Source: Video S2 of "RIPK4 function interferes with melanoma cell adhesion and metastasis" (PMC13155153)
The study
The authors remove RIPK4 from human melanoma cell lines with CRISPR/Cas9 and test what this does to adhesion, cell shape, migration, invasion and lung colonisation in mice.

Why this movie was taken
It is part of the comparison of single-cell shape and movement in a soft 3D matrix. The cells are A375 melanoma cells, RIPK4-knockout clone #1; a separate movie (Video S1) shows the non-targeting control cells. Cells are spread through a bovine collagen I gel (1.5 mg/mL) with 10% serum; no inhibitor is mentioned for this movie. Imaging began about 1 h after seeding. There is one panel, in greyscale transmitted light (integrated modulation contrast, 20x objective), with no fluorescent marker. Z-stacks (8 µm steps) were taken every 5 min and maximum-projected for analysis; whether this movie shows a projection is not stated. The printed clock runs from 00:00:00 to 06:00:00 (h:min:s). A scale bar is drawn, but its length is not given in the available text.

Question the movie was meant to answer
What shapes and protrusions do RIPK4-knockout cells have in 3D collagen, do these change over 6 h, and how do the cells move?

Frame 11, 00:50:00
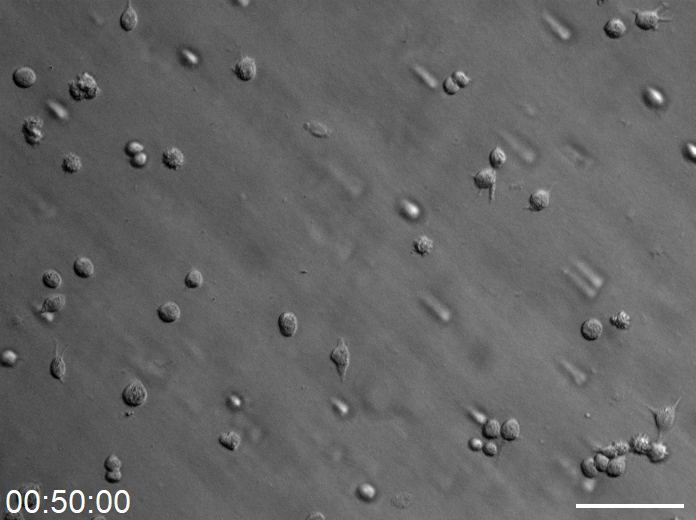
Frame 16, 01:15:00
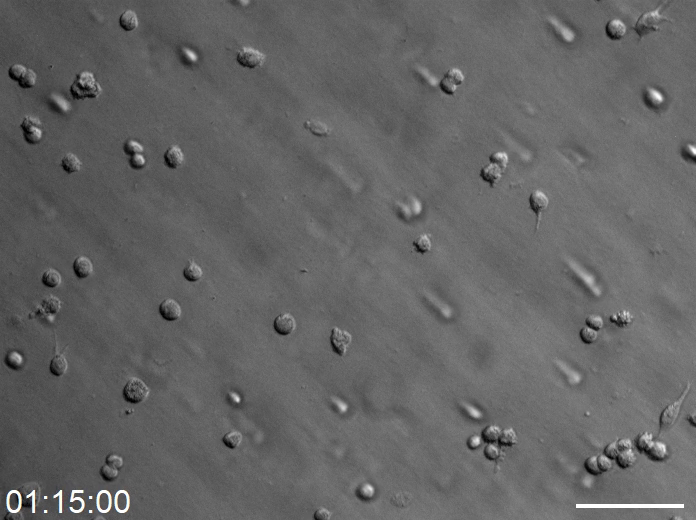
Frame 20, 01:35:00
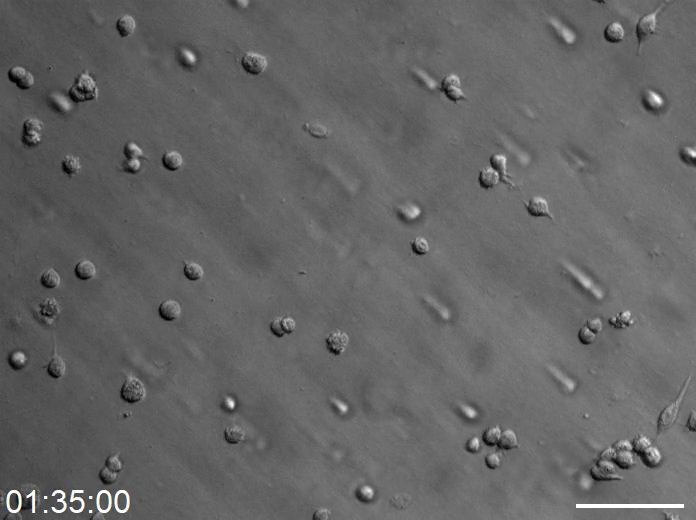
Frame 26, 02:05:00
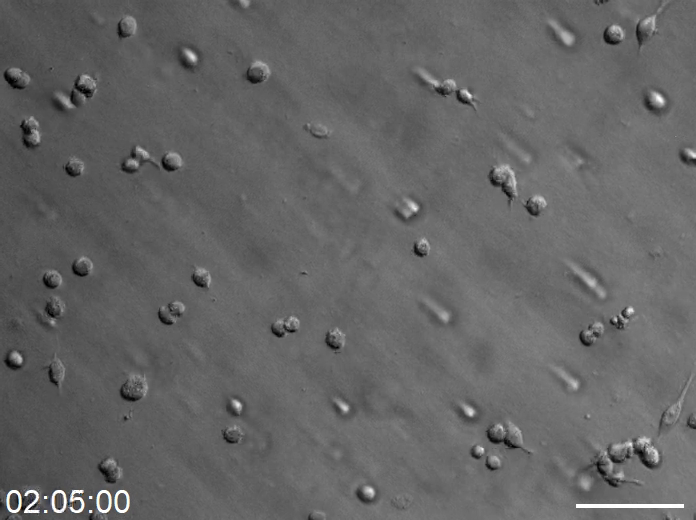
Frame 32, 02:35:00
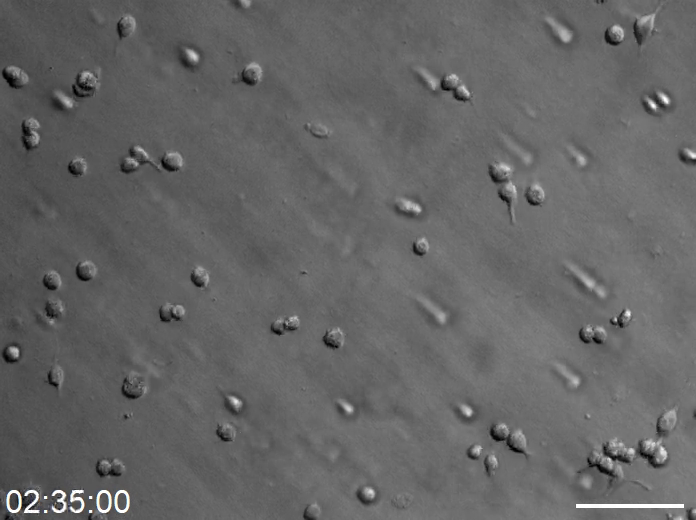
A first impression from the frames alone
Touching round cells slowly rotate about each other, apparently in the same sense in two pairs. Seen: the line joining the two cells of the four-cell group's upper pair is near-horizontal at 00:50, oblique at 02:05-03:05, vertical by about 03:35, and tilted past vertical by 04:15-04:45, before the lower cell divides. The 01:00 sister pair turns similarly, from one diagonal through horizontal (02:30) towards vertical (03:25 onward). If cell identities are followed correctly, both turn clockwise in the image. A third pair near the top left of centre pivots about 05:20, direction unclear. Established: coherent, sometimes handed, rotation of cell doublets in 3D gels is described mainly for epithelial cells. Inference: 'non-motile' round knockout cells may be motile against each other, with cadherin-like contact converting traction or cortical flow into rotation. Centroid displacement would score this as little movement. Two pairs cannot establish handedness.

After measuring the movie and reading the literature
Touching melanoma cells slowly turn about each other
In a soft collagen gel, 6 of 10 tracked touching pairs of melanoma cells turned around each other by about 95-160 degrees over hours, 4 one way and 2 the other, and 2 of 5 control pairs also turned, so the turning is real but is not shown to be one-handed or caused by loss of RIPK4.

The cause of the turning cannot be tested here, and the suggested common direction came out against the claim. What stands is the movement itself.

Two touching pairs of rounded RIPK4-knockout melanoma cells were said to turn slowly clockwise. Both do. In the four-cell group, the line joining the upper pair goes from +1 deg (frame 11) to +111 deg (frame 58), before the lower cell divides. The sisters born at 01:00 go from -63 to +74 deg by frame 46, then pause. The third pair turns clockwise by 154 deg. Jitter is 1-4 deg, and four tracker settings agree within 14 deg for the first two pairs. Separated neighbours span 8-12 deg. The gel around four turning pairs rotates no more than 1.2 deg per interval; the method read a synthetic 5 deg turn as 3.8.

I tracked ten knockout pairs. Six turn by 95-160 deg: four clockwise, two counter-clockwise. One swings both ways; one wobbles; two turn little in short windows. Five of the six are sisters born in the film. Pairs were chosen by eye, some windows were cut after looking, and at least two untracked pairs seem to keep their orientation, so this is no population rate.

In four pairs the cells move 11-21 px while their centre moves 2-8 px: true orbiting. The first pair is different; one cell moves 28 px, the other 12, as if climbing round its neighbour. The evidence for persistence is modest. A sign-flip test favours three of 15 pairs before correction and only one, marginally, after it.

The control movie shows turning in two of five pairs, one each way, one with an ambiguous path. The behaviour is not specific to the knockout; rates cannot be compared from one movie each.

My best explanation, at about 65%, is active rearrangement at the contact, often after division. Independent wandering of each cell remains possible. Cadherin and cortical flow are untested, and N-cadherin is about halved in these cells. The movie is a single slice, so tilt adds error. Displacement statistics would miss this for the pair centre only; the paper tracked single cells.

The source text, Fig. 6 and supplement text do not mention turning pairs; Fig. S4-S5 and Fig. 7 images were not viewed. The nearest paper opened shows epithelial colonies rotating either way. Only the cell type and setting are left as new.

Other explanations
1. Independent movement or protrusion of each cell, the joining line turning passively or as a random walk. For: A and G have a protruding cell; E, D; weak persistence tests. Against: smooth turning at near-fixed spacing in B, F, I. About 30%; cannot be excluded.
2. Gel swirl or field rotation: excluded for A, B, F, I (at most 1.2 deg per interval); not measured for C and G.
3. Identity swap: unlikely in A, B, F, I (largest steps 10-22 deg); C has one 47 deg step; G has a 27 deg step; control c is ambiguous.
4. Tilt through the single optical slice: possible where cells overlap (E near fr 25, K fr 37-47); cannot alone give B's 130 deg. About 5%.
5. Shared handedness: came out against (4 cw, 2 ccw, E both). A weak bias cannot be excluded with 6 pairs.
6. Knockout effect: 6 of 10 against 2 of 5 from one movie each, with different pair ages and windows; cannot tell.

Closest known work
Nearest opened: PMC9943890, T84 epithelial colonies rotate persistently, clockwise and anticlockwise equally. Same: rotation in contact, mixed sense. Differs: epithelial colonies of many cells on a flat surface.
PMC12714399 (opened): epithelial cysts in 3D gel show rotational collective migration. Differs: multicellular epithelial cysts.
PMC4686989 (opened): model of coherent rotation under confinement.
PMC7887597 (opened): dividing cancer cells in collagen leave voids between cell and matrix; the passages returned do not describe sister turning.
PMC9803321 (opened): cell doublet model, no match for rotation.
PMC3277511 (Tanner 2012): tried, not available.
PMC8423822, PMC8253101: openings only, melanoma migration modes.
MDCK doublet and endothelial-pair rotation are recalled from memory, not found.
Left as new: only the cell type and setting (melanoma pairs, mostly sisters, in soft collagen).

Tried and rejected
Shared handedness: 4 cw against 2 ccw, E both ways. Gel rotation: rejected for 4 pairs. Knockout specificity: not supported, 2 of 5 control pairs turn. Scaling exponent as proof of persistence: dropped, it does not separate turning pairs from D or the A-to-blur line. 'Centroid displacement would score this as little movement': true for the pair centre only; single cells in A, B, C, F, I shift 11-28 px (5-13 um at the printed bar), no less than the roughly 5 um mean read from Fig. 6B (different time windows). Tracking of A and E first began at wrong points and was redone. K cut to fr 25-35 and J to fr 41-52 for overlap or frame edge; B cut at fr 50 and G at fr 30. Control c is ambiguous by 180 deg. A check returned nothing and was repeated as a check.

